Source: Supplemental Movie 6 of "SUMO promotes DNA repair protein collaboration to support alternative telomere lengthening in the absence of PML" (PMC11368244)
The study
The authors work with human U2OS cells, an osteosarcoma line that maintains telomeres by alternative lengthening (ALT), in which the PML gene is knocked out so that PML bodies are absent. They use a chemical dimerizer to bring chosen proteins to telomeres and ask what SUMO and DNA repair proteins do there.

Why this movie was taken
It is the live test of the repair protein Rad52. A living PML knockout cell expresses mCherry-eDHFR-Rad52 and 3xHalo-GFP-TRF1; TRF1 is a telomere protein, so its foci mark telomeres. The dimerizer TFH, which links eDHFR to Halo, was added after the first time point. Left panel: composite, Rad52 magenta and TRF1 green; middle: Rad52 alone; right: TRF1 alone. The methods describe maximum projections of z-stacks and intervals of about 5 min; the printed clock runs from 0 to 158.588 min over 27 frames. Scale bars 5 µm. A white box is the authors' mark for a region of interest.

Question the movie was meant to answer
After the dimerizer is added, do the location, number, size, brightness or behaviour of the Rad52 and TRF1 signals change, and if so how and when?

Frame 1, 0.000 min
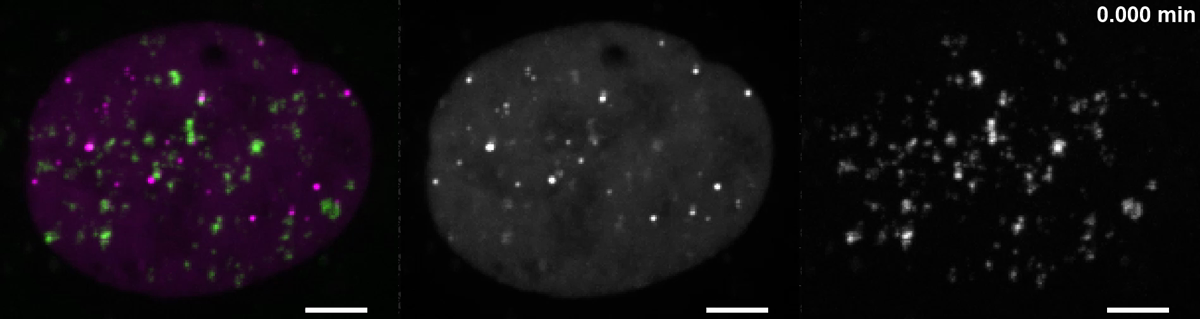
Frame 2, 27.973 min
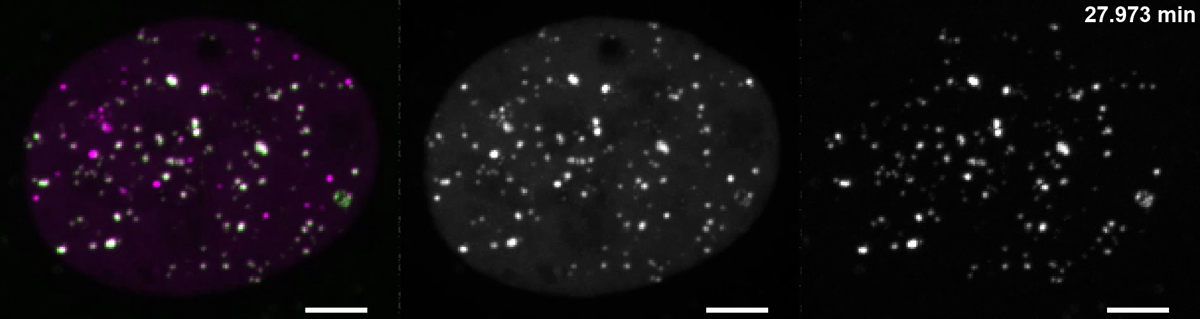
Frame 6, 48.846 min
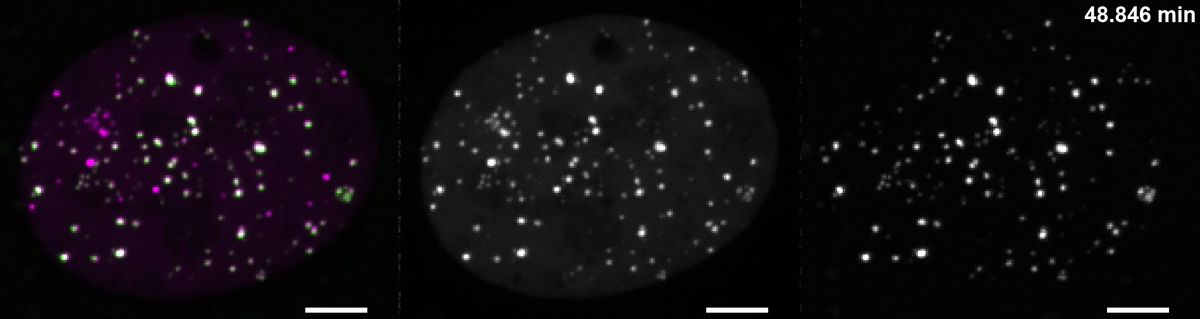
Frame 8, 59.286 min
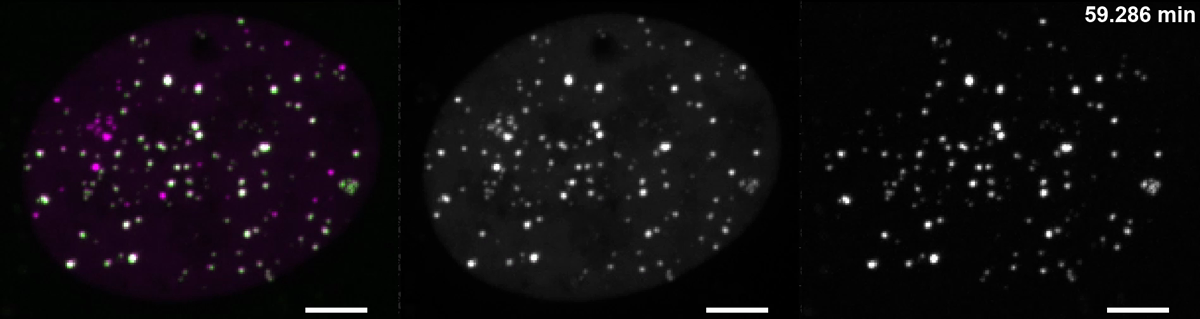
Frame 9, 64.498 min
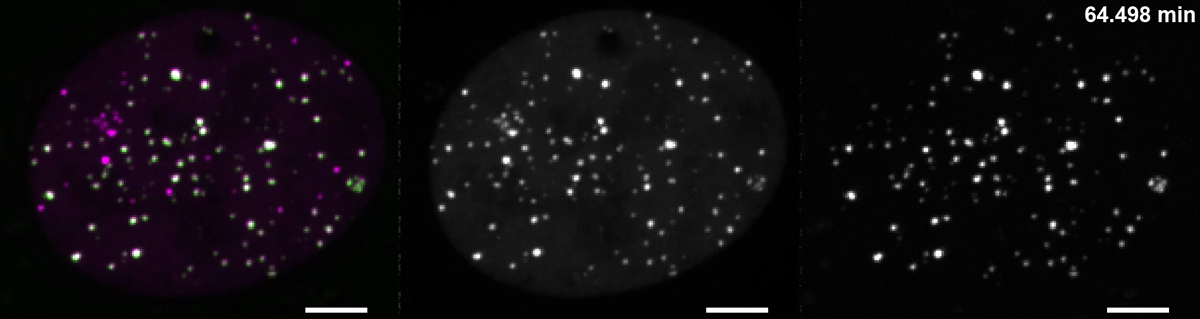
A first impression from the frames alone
One telomere-free Rad52 cluster grows while every other Rad52 class dims. Seen: a faint group of Rad52 puncta at 0 min is clearly brighter by 28 min, with a new bright focus at its margin. Earlier measurements put it about doubled by 28 min and up by roughly another quarter by 159 min, while nucleoplasmic, telomeric and isolated Rad52-only foci all fade. Bleaching or protein loss would dim all classes alike, so the group must be gaining Rad52. The dimerizer should pull Rad52 toward Halo-TRF1, yet this group has no clear TRF1. Inference: it may be one damaged chromosome domain with growing single-stranded DNA, an under-replicated or amplified region, or a condensate growing at the expense of smaller ones (ripening). The dimerizer or telomere loading might provoke it, but its faint presence at 0 min argues that it began earlier.

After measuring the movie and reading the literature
Telomere-free Rad52 cluster grows while others fade
In the one cell filmed, a patch of spots of the DNA repair protein Rad52 with almost no telomere marker gained Rad52 signal for about two hours while the nucleus as a whole lost about half; what the patch is, and why it grows, is untested.

First, what could not be tested: no cell with Rad52 but without dimerizer was filmed, no damage or DNA marker was imaged in this cell, and there is one patch in one cell. Cause is therefore open.

Rad52 gathers on damaged DNA. Here a dimerizer pulls tagged Rad52 onto telomeres, and telomeric Rad52 rises about four-fold by 28 min. One patch in the upper left of the nucleus behaves differently. It begins as three faint puncta at 0 min and by 28 min holds several more plus a bright focus at its edge. Its Rad52 signal goes from 5,045 to 26,792, then gradually to about 40,000 by 112-132 min. In matched windows after 28 min the patch rises 1.32-fold while the nuclear total falls to 0.63, isolated Rad52-only foci to 0.55 and telomeres to 0.82. None of 14 isolated tracks grows, 5 of 6 patch tracks do, and 12 of 63 telomere tracks do. TRF1 in the patch could account for at most a tenth of its Rad52.

Some measurements weaken this. The summed peak heights in the patch hardly change; the late gain lies in area and one central spot. The rise is not smooth, one patch track falls, and a two-dimensional projection cannot rule out spots unstacking in depth. Steady sharpness and steady isolated foci across the gap argue that focus is not the main cause.

The first reader's inference that the patch gains Rad52 is supported. Whether it takes Rad52 from smaller foci is undecided: isolated foci fade slightly more than the nucleus in one comparison and less in another.

I read the patch as a pre-existing domain with many repair sites, perhaps damaged or under-replicated chromatin. Fig. 6A of the paper helps: another knockout cell shows groups of small Rad52 puncta before dimerizer, with BLM puncta grouped at matching places, still there two hours later. That makes a dimerizer cause less likely, though that cell had SUMO inhibitor and extra BLM and no telomere panel. Damaged territories from micronuclear chromosomes are the nearest known structure I opened (also), but nothing here shows that origin.

Fig. 5B prints this same cell with the patch visible and unmarked, and the passages read do not discuss it. What is left as new is narrow: live gain of Rad52 in one telomere-poor patch, in one cell.

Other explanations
1. Condensate ripening or transfer from smaller foci (about 20% as main cause). My first comparison (isolated 0.55 against nucleus 0.54) mixed windows. In matched windows isolated foci fade slightly more (0.55) than the nucleus (0.63) or nucleoplasm (0.60) and their slope is steeper (-0.57 against -0.45% per min); but from frame 2 to 27 they fade less (0.61 against 0.54). So a small transfer is neither shown nor excluded. The patch's late gain (14,931 to the maximum) is small enough to come from nucleoplasm, isolated foci or telomeres. Merging inside the patch (peaks 7-10 down to 5-7) is likely alongside.
2. Projection, focus or gap artefact (about 10%). Against: steady isolated foci and sharpness, central spot rising. For: summed peak heights change little; unstacking in z can raise a maximum-projection sum.
3. Dimerizer or telomere loading provokes the growth (about 8%). For: the steepest rise spans its addition. Against: puncta precede it; grouped puncta at 0 min in Fig. 6A. No untreated control.
4. Dimerizer loading on dim TRF1 (about 3%): at most 10% of the signal.
5. Overexpression aggregate (about 8%): not excluded; no endogenous Rad52 here.
6. Phototoxic damage (about 5%): does not explain one patch present at 0 min.
These overlap and need not sum to one.

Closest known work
Nearest opened: PMC10322708: re-incorporated micronuclear chromosomes form large gamma-H2AX/MDC1/53BP1 territories (MN bodies) lasting over 21 h on average. Same: one confined nuclear patch. Different: origin known, damage stained; no Rad52 in the passages read. What is left as new: only the live gain of Rad52 in one TRF1-poor patch, of unknown origin.
PMC10307639 (opened): damaged fragments cluster and resemble MN bodies in interphase; no Rad52 growth in the passages read.
PMC7000754 (opened): yeast Rad52 foci are liquid-like and fuse; differs in organism and induced damage.
PMC11368244 (opened, source): Rad52 condensates at telomeres and HOtag3; its Fig. 6A already prints grouped Rad52 and BLM puncta in another cell without comment.
Not opened (abstract only): PMC5855741, live 53BP1 focus kinetics in U2OS after clustered damage; PMC7924958, yeast Rad52 focus size scales with break number.

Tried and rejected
Phase correlation alone did not follow the patch, so its centre was refined per frame. A first tracking script failed at a print line and was rerun. Point matching between frames 1 and 2 was poor (18%): no spot identity is claimed across that gap, and whether the bright marginal focus is new or moved in is undecided. My earlier statement that isolated foci fade exactly as the nucleus does was withdrawn after matched windows. Automatic partner-free focus counts in other movies mix in nucleolar and noise peaks and are not used. Searches found no report of Rad52 growth in one patch in a living human cell; they cover openly licensed titles and abstracts only.

